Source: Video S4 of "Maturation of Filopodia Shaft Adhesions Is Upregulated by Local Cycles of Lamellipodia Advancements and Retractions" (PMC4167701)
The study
The authors film rat embryonic fibroblasts (REF52, stably expressing β3-integrin-EGFP) spreading on fibronectin-coated surfaces, and ask how adhesions along filopodia develop in relation to the movements of the neighbouring lamellipodium.

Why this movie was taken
It is a drug-treatment movie. The cell was preincubated for 30 min with 30 µM ML-7, an inhibitor of myosin light chain kinase (MLCK, which activates myosin II), then plated on fibronectin-coated glass and kept in the drug. Only the red channel is shown: DiI, a lipid stain marking the cell membrane; the integrin signal is not displayed. Single panel, confocal, 37 °C. The white rectangle marks a stretch of cell edge containing a filopodium, which the authors analysed separately as a montage. One frame every 5 s for about 5 min; the printed clock runs from 0 to 295 s, starting about 25 min after plating. Scale bar 5 µm.

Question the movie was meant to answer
How does the edge of the cell move over time, particularly next to the filopodium, when MLCK is inhibited?

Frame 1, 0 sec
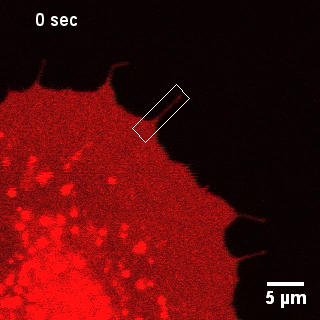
This fibroblast is spreading on fibronectin, pushing out a flat lamellipodium in which Arp2/3-branched actin polymerises against the membrane, while slender filopodia, built on parallel actin bundles, reach ahead of it. Integrins link both structures to the fibronectin. In untreated spreading cells, the edge commonly alternates between advance and retraction, with myosin II pulling on the actin network and on young adhesions. ML-7 should lower MLCK-driven myosin II activation, so the movie asks whether the edge still cycles, and how it moves beside a filopodium, when that pull is weakened. DiI reports membrane position only; adhesions, actin and myosin activity are not visible here.

About 25 min after plating, the cell is already well spread, with a broad, even sheet outside a bright, thick centre and scattered membrane puncta, probably endosomes that have taken up DiI. Five filopodia extend about 3–5 µm beyond the sheet, so their formation or persistence does not require full MLCK activity. The membrane rises to a point at several filopodial bases and bows inward between neighbours, most deeply between the two on the right flank. This suggests the filopodia are anchored and hold the edge forward locally, though faster protrusion along their shafts would look similar. One frame cannot tell whether the edge is advancing or retracting.

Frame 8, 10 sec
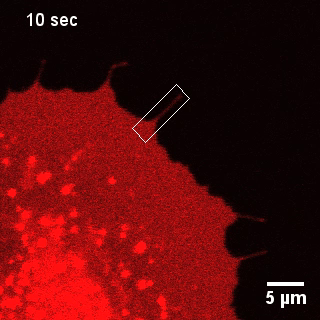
The cell holds its edge almost still over these 10 s. Neither the lamellipodium nor the base of the boxed filopodium moves by more than about 0.2 µm, roughly the limit of what can be read here. An edge protruding or retracting at several micrometres per minute would have shifted visibly, so actin assembly at the membrane is probably being nearly balanced by rearward flow and membrane tension. A slow advance or a brief pause would look the same, so this interval cannot yet show whether ML-7 has suppressed cycling.

All five filopodia persist with nearly constant length, and the concave edge between the right-flank pair keeps its shape. That fits anchored shafts and bases, but it does not test whether they actually hold the edge forward. Most DiI-positive puncta inside the cell also stay in place, so there is no sign of a bulk inward contraction.

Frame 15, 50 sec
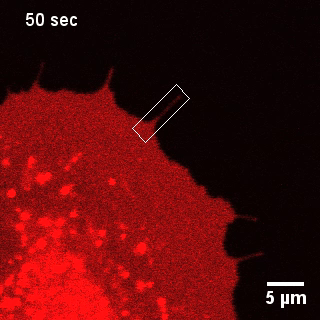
The fibroblast keeps its lamellipodium almost stationary while several filopodia shorten, so filopodial length and sheet position are changing independently here. The filopodium next to the boxed one loses its bent outer segment, about 2 µm, between 30 and 45 s, leaving a straight stub. At roughly 10 µm/min this is fast beside the roughly 2 µm/min retrograde movement measured in other filopodia (PMC6689027), so the tip probably let go of the fibronectin and recoiled, or lifted out of the confocal plane. The upper right-flank filopodium shortens by about 1 µm between 10 and 30 s, then holds its length; the upper left one loses about 0.4 µm by 35 s, and the lower right-flank tip begins to draw in from about 45 s.

The sheet beside these filopodia does not follow them inward, and the boxed filopodium and its base barely move. Between the boxed filopodium and the right-flank pair, the edge reshapes by only a few tenths of a micrometre, without a clear protrusion–retraction cycle. Outer attachments therefore fail at several filopodia. In other cells, filopodia with weakened myosin II keep their shape but adhere poorly to fibronectin (PMC6689027), which would fit, but these frames show neither adhesion nor myosin, and tips also turn over in untreated cells.

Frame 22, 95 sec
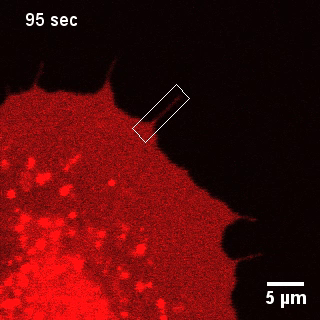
The fibroblast now rearranges its lamellipodium around the upper right-flank filopodium: as the rounded shoulder beside the shaft flattens by about 0.5 µm, the sheet at the base creeps up the shaft by about 0.6 µm between 60 and 80 s, forming a sharp cusp, and has begun to slip back by 95 s. This base is therefore not fixed. Branched actin could be extending the sheet along the shaft, or membrane tension could be drawing the shoulder into a web around it; a membrane stain cannot separate the two.

The lower right-flank filopodium continues to lose its tip, about 0.5 µm by 80 s, while its base stays nearly put, again suggesting weak outer attachment, though loss of focus would look similar. The filopodium next to the boxed one lengthens by about 1 µm, mainly after 75 s, probably because actin assembles at its tip, although the tip settling back into the focal plane would look alike.

Elsewhere the free edge recedes by only about 0.2–0.3 µm, and the bay on the right flank rounds. Part of this is a shared displacement: the DiI-positive puncta have crept about 0.25 µm in one direction since the start. The boxed filopodium and its base stay nearly still, so local edge movement persists in ML-7, but it is small.

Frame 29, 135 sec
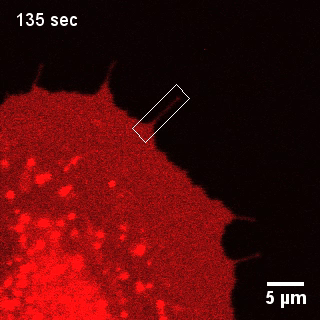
The fibroblast withdraws the cusp it had pushed along the upper right-flank filopodium. The base slides back by about 0.6 µm over 40 s while the tip hardly moves, so more bare shaft is exposed. With the preceding creep up the shaft, this makes one small local advance and retreat lasting just over a minute, confined to the sheet around a single filopodium. Sheet and shaft are therefore partly uncoupled, with the shaft probably attached to fibronectin farther out; the retreat could come from actin disassembly, retrograde flow, membrane tension or residual myosin pull.

Elsewhere the lamellipodium stays quiet. The boxed filopodium's base recedes by about 0.2–0.3 µm and its tip nearly holds, while the margin toward the right flank has lost its broad bulges and keeps only fine serrations, which are at the reading limit and need not be biological. Nearly all puncta continue to shift together, about 0.35 µm since the start, and the filopodial shafts shift sideways in the same direction. Stage drift or translation of the whole cell fits this better than contraction toward the centre, so much of the apparent slow withdrawal elsewhere may not be retraction of the lamellipodium.

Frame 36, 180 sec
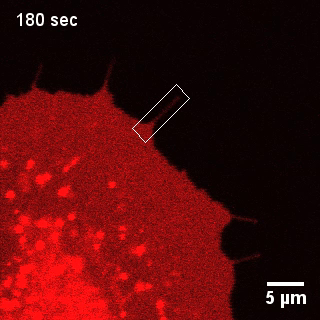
The fibroblast's lamellipodium changes very little. The stretch between the two upper filopodia, the bay on the right flank and the margin below it recede by only about 0.1–0.2 µm in 45 s, close to the reading limit, and about 0.06 µm of this is displacement shared with the puncta. Actin assembly at the edge is probably nearly balanced by rearward flow and membrane tension.

The clearer changes are at two filopodial bases. Membrane at the base of the upper right-flank filopodium slips back another 0.2–0.3 µm while its tip holds, and the cusp at the filopodium next to the boxed one narrows and recedes by about 0.3–0.4 µm. Both expose shaft rather than pulling the filopodium in. The latter filopodium also bends at its tip around 150–160 s and is nearly straight again by 180 s, suggesting its outermost part is free of the fibronectin even if the shaft is attached.

The boxed filopodium keeps its base and length. Three minutes in, the broad edge has shown no protrusion–retraction cycle; the only clear advance was the brief one along the upper right-flank shaft. A quiet edge is compatible with reduced MLCK-driven pull, though other causes remain possible.

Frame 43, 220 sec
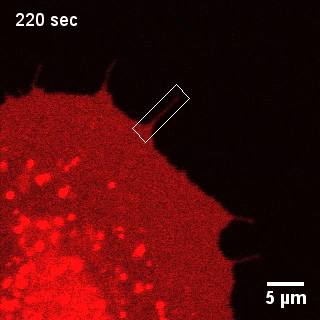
The fibroblast shortens the exposed part of its upper right-flank filopodium from both ends. After about 195 s the tip withdraws by about 0.3 µm, while the sheet at the base creeps forward along the shaft by about 0.2–0.3 µm and tapers more sharply. This is a smaller repeat of the earlier cusp advance at the same filopodium, so membrane there keeps fluctuating along the shaft instead of sitting at a fixed anchor. Reduced tip assembly relative to retrograde flow, or partial release, could explain the tip; so could the tip leaving focus.

Away from this shaft the lamellipodium remains quiet. The margin between the two upper filopodia and the wall of the right-flank bay recede by about 0.2 µm in 40 s, of which up to about 0.1 µm is the displacement that the puncta share. The margin beyond the boxed filopodium smooths slightly without a broad protrusive phase, probably because membrane tension straightens the edge where local actin assembly weakens.

The boxed filopodium and its base remain nearly still, so the local fluctuation on the right flank is not seen at the filopodium under study.

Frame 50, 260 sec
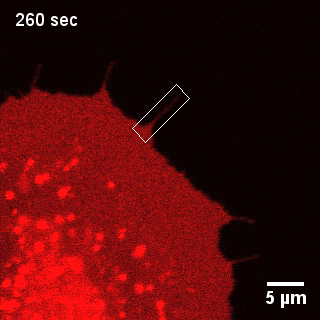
The fibroblast still does not re-protrude its broad edge. The second small cusp at the upper right-flank filopodium subsides: its base slips back by about 0.2–0.3 µm while the tip holds, so the earlier tip loss was a brief event rather than a progressive collapse. Sheet and shaft again move separately here, as expected if the shaft is held along its length while the membrane web at its base comes and goes, although local gain and loss of branched actin would look the same.

Beside the filopodium next to the boxed one, the small shoulder smooths by no more than about 0.2 µm and the tip barely changes. The bay wall and the margin between the upper filopodia recede by about 0.1 µm, below what can be read securely. The boxed filopodium keeps its length, and its base shifts by at most a few tenths of a micrometre.

Any common displacement of the puncta is now too small to resolve. After more than four minutes the broad edge shows slow, slight loss without a cycle, compatible with reduced MLCK-driven pull but not proof of it.

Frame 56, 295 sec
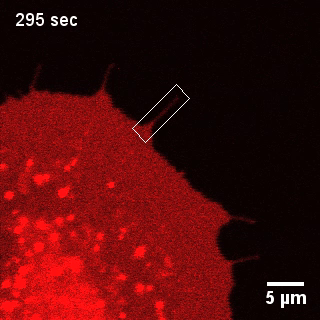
The fibroblast ends the movie as it has been for minutes, with its lamellipodium nearly stalled and perhaps still withdrawing. The right-flank bay wall and the margin beyond the boxed filopodium recede by only about 0.2 µm in 35 s, at the reading limit. The boxed filopodium and both right-flank shafts keep their lengths and bases within about 0.2 µm, so the filopodia outlast the small loss of sheet beside them. Internal puncta shift individually, probably as vesicle traffic, with no common displacement that can be resolved in this interval.

Over nearly 5 min the edge recedes by roughly 0.5–1.1 µm in the field, but the puncta share a displacement of about 0.6 µm, and the filopodial shafts shift sideways with them. Allowing for that, the lamellipodium itself has retracted patchily, from nothing along the margin between the upper filopodia to about 0.7 µm at the bay. The only clear advance and retreat was the small one at the upper right-flank shaft. Weakened MLCK-driven pull on a nearly balanced edge would explain this, but a cell finishing its spreading could look similarly quiet, and the integrin signal would be needed to show whether adhesions hold the shafts.

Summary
This spreading fibroblast pairs a lamellipodium, normally driven by branched actin, with bundled-actin filopodia linked to fibronectin by integrins. With MLCK inhibited, the broad edge stays quiet: it recedes slowly by about 0.5–1.1 µm over 295 s, without a protrusion–retraction cycle. Much of this is shared movement. Puncta across the cell shift about 0.6 µm in one direction, mostly early, and filopodial shafts move sideways by 0.3–0.5 µm the same way. Stage drift explains this most simply, since attached shafts should stay put if only the cell body moved. Without it, the edge loses between nothing and about 0.7 µm, most at the right-flank bay.

The filopodia are livelier. Four of five shorten within the first 80 s, and the one next to the boxed filopodium then partly regrows by 95 s. At the upper right-flank shaft the sheet creeps forward about 0.6 µm at 60–80 s and slips back by 135 s, with a weaker repeat near 220 s. Broad bulges along the right-hand margin flatten, mostly by about 100 s.

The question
Under ML-7, the edge beside the boxed filopodium moves inward slowly and does not cycle. From 0 to 295 s its base recedes by roughly 0.8–0.9 µm and its tip by about 0.5 µm; after allowing for the shared displacement, the tip is essentially stationary and the base has lost about 0.2–0.3 µm, so slightly more shaft is exposed. An untreated cell of the same study (Video S3) behaves differently: its edge advances and retreats by about 1.3–2 µm within comparable five-minute windows, repeating every two to four minutes, whereas the broad edge here reverses by less than 0.4 µm. That supports damped cycling under MLCK inhibition. It does not prove it: these are single cells, time after plating overlaps only partly, and stretches of edge in another untreated cell (Video S1) reverse by only about 0.5–0.9 µm. Slower cycles could also be missed in five minutes.

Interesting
1. The sheet advances and retreats along one filopodial shaft while the neighbouring broad edge does not. Cycling may survive locally where a shaft guides the membrane, or tension may simply reshape a membrane web. Confidence is high for the movement, low for its cause. Imaging Arp2/3 or actin alongside membrane would separate these.

2. Several filopodia lose their outer part early, one losing about 2 µm in roughly 10–15 s and then partly regrowing. In other cells, filopodia with suppressed myosin II keep their shape but adhere poorly to fibronectin (PMC6689027), so weak tip adhesion under ML-7 is plausible. Confidence is high for the apparent shortening, low for detachment, because tips could leave focus. Fast z-stacks or TIRF with integrin and actin markers, with and without ML-7, would test it.

3. Sheet and shaft partly uncouple: bases at the boxed and upper right-flank filopodia recede while tips hold. Adhesions along the shaft may resist withdrawal. Confidence is moderate for the motion, low for adhesion. Imaging β3-integrin with membrane, then severing shafts by laser, would test it; substrate-bound beads would settle the drift.

